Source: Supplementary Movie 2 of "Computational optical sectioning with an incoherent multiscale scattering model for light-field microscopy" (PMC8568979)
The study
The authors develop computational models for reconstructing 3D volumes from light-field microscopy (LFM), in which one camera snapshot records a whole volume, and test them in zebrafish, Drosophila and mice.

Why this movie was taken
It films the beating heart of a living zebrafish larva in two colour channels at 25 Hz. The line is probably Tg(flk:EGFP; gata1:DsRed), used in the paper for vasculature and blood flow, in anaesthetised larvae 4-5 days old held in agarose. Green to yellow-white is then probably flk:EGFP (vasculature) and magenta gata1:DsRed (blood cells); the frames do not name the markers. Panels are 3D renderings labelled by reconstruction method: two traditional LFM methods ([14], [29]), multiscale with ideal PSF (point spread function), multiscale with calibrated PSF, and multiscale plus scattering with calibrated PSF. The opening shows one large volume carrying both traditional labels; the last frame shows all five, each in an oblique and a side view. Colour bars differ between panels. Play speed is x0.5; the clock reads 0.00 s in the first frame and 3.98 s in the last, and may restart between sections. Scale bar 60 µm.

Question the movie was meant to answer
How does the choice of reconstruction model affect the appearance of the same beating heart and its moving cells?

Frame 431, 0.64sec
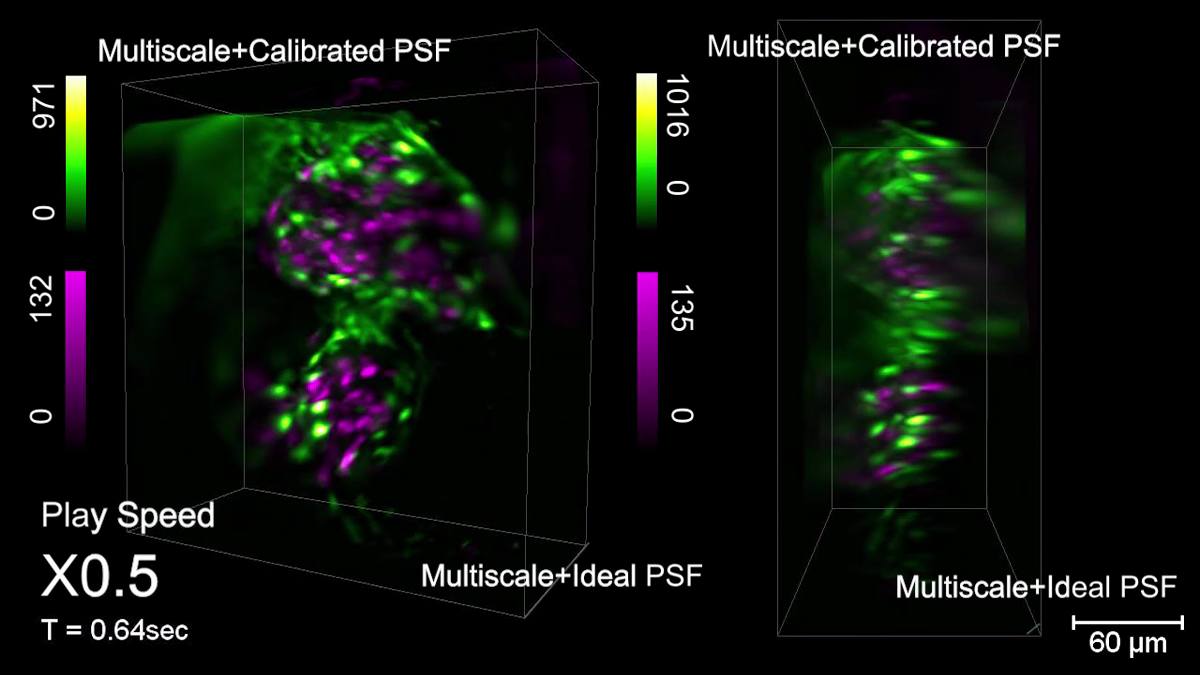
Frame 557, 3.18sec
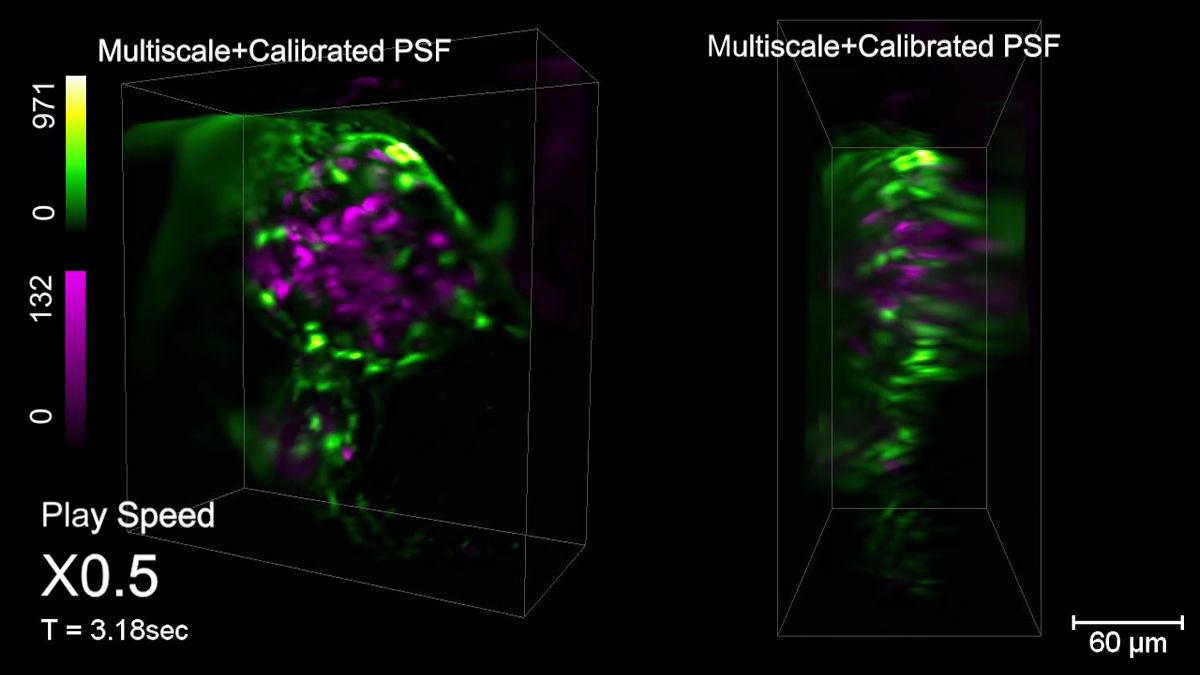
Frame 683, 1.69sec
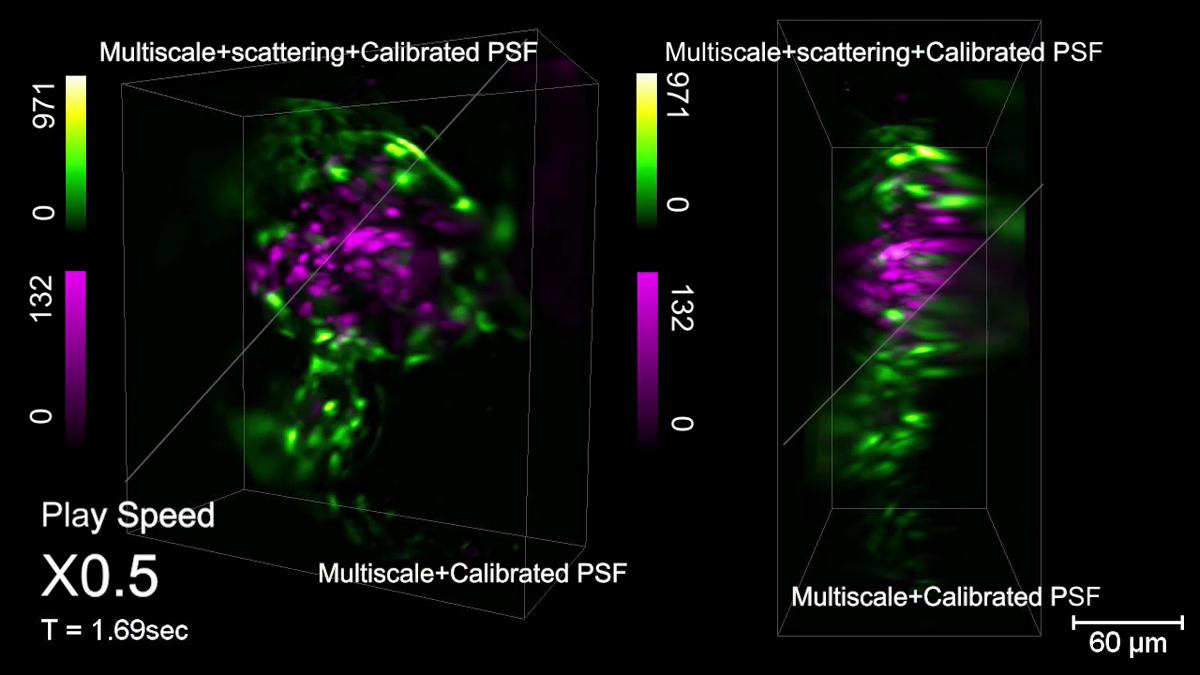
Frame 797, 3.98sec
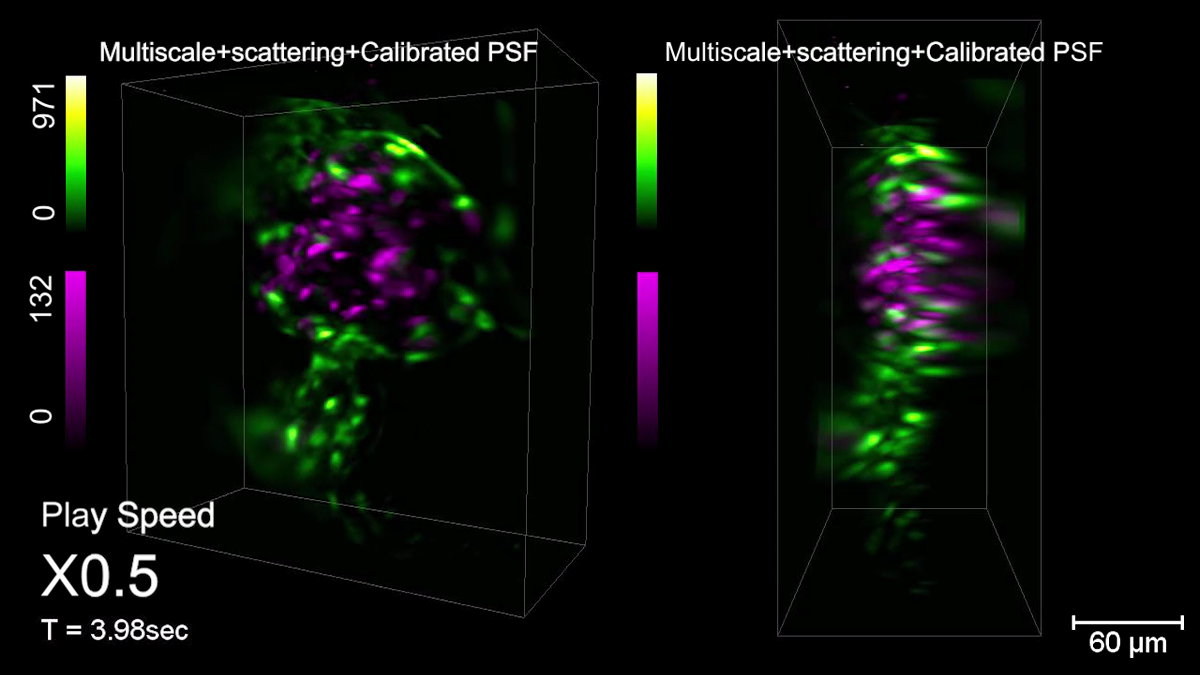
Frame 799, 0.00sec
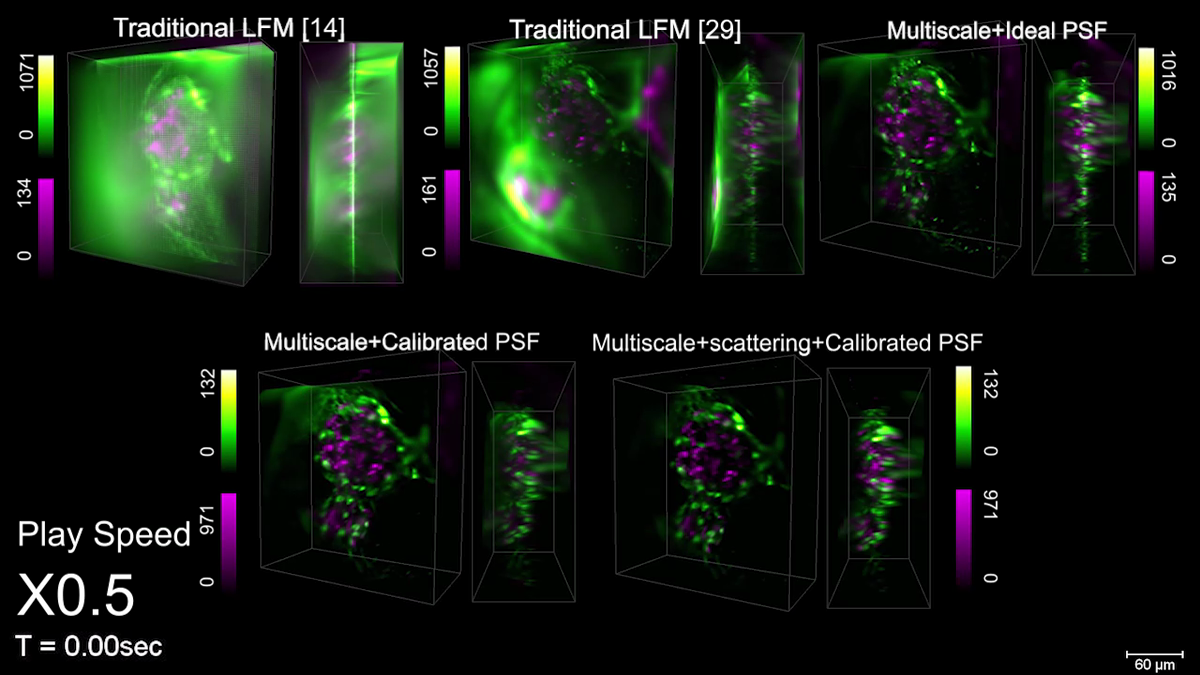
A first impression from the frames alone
The atrium contracts as a wave that closes its venous end first. Seen: the venous wall bends and forms a neck while DsRed cells still fill the canal side (frame 513; same instant with scattering in frame 712). The atrium is then collapsed with a fully drawn-in venous corner (frames 541, 740). My beat-aligned notes put the floor about 0.04 s and the opposite wall about 0.06 s after the venous wall. Known: pacemaker cells lie at the venous pole. Inference: activation order alone may make the inlet act as a functional closure before a venous valve is needed. The delays are only one to two volumes, so the order is firmer than the values.

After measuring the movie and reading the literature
Fish atrium squeezes from its inlet inward
In one zebrafish larva, in 8 of 8 beats measured, the atrium tightened at its vein end about 0.07 seconds before the far wall, but the movie cannot show whether this squeeze stops blood flowing back into the veins.

The missing test comes first: whether the atrial inlet acts as a valve depends on flow direction at the neck, and volumes 0.04 s apart cannot give it. Nor was the neck's opening measured, since only renderings are available.

What is seen is order. The upper chamber is the atrium: as it empties, the lower one fills with DsRed cells. In 8 of 8 beats, in unaligned volumes, flk density rises at the opposite wall 0.061-0.079 s after the inlet neck, in two reconstructions of one recording. Beat-aligned wall tracking agrees: 20% of inward movement comes at -0.046 s at the inlet side and 0.004 s opposite, and half contraction is separated by about 0.07 s. The beat lasts 0.456 s and exposure 10 ms. This is one fish.

Several results limit the claim. Tracking failed at 8 of 14 angles, including the whole floor, so the floor delay is unverified. The roof is not strictly graded, and the far wall does not follow the chamber centre, so a smooth front is not shown. Both measures use fixed positions; translation was not corrected for.

Relaxation also starts at the inlet: that side is most inward at 0.024 s, the opposite wall at 0.132 s. Frame 513 does show the neck forming over a filled atrium, but frames 541 and 740, at 0.10 s, show it reopening with DsRed returning.

Closure remains untested. The neck loses DsRed as the ventricle fills, but emptying has no direction. Streaked cells lie in or near the neck early in systole. Lower-vein DsRed rises slightly then, as reflux would do, while other vein regions are flat; all then fall, which damming would not predict. The colours are recorded alternately, so small wall-to-cell delays are unsafe.

The source paper displays the sequence in Supplementary Fig. 11g as 'engine-like dynamics' without measuring it. Fig. 4 and Supplementary Fig. 12 add nothing on timing; Supplementary Fig. 9a was not opened. The nearest known result, PMC5747520, shows calcium activation from inflow to outflow at 36-52 hpf. PMC5946799 measured regurgitation into the sinus venosus near 3 dpf, 0.101 nL per beat against 0.239 nL net, so a venous-first beat need not seal the inlet.

What is left as new is a 0.05-0.07 s mechanical lag and venous-first relaxation in one 4-5 day heart. The pacemaker cause is inferred, and closure is a hypothesis for recording at 100 volumes per second or faster.

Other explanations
1. Bulk translation or rotation mimics the delay, about 10%. For: roof drifts down before systole; both wall tracking and density use fixed positions, and no translation-corrected test was run. Against: well-tracked walls on both sides move inward, by about 33 px at the inlet side and 70 px opposite.
2. Sampling, alignment or colour multiplexing artefact, under 3% for wall order. For: channels are time-multiplexed, so green-red offsets under 0.04 s are unsafe. Against: order holds in green density alone, per beat, in unaligned volumes, 8 of 8.
3. Passive drawing of the inlet by the ventricle, about 5%. The inlet moves before DsRed clearly enters the ventricle, but only by about one volume, across colours.
4. Reflux through the narrowing neck: not excluded, about 50% for some reflux; measured in a younger fish.
5. A venous valve already does the job: no leaflet resolved; cannot tell.

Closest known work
Nearest: PMC5747520 (opened at passages): calcium activation runs smoothly, ring-like, from inflow to outflow in zebrafish hearts at 36-52 hpf. Same: venous-first order. Differs: calcium, younger. Left as new: only a wall-motion lag of 0.05-0.07 s and venous-first relaxation in one heart at 4-5 dpf (age from Methods).
PMC5946799 (opened): about 3 dpf, flow mapping finds regurgitation from atrium into sinus venosus, 0.101 nL per beat against 0.239 nL net. Counts against a complete seal, at a younger stage.
PMC7914448 (opened at passages): contractions start at the venous pole; pacemaker at the inner curvature of the venous pole by 72 hpf.
PMC7021898 (opened at passages): same marker pair, 5 dpf heart at 90 volumes per second; no contraction order in the passages read.
PMC9409458 (opened at passages): reviews wave-driven pumping giving way to full-chamber contraction at late looping.
PMC2773122 (opened at passages): retrograde flow, mainly at the atrioventricular canal.
PMC8284633 (opened at passages): 200 volumes per second hybrid; nothing relevant found.

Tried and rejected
Ridge tracking at 8 of 14 angles, all of the floor included: discarded as unreliable. Map of DsRed steepest fall: no clear inlet-first gradient, unlike the green-peak map. DsRed half-fall along the inlet axis: non-monotonic (-0.036 at 380 px, about 0 at 405-430, -0.048 at 455, -0.036 at 480, 0.000 at 505, +0.032 at 530), so no flow direction claimed. Vein DsRed as a reflux meter: weak, mixed in sign, edge-contaminated. DsRed at 480-525 px fell strongly in the calibrated panel (-0.83 +/- 0.09) but weakly with scattering (-0.28 +/- 0.10), so outer-inlet clearing depends on the reconstruction. Mass balance and cell tracking between volumes were not attempted: rendered display and 0.04 s steps. Five searches on inlet closure, pumping or venous valves found no larval zebrafish test of closure; weak evidence of absence.

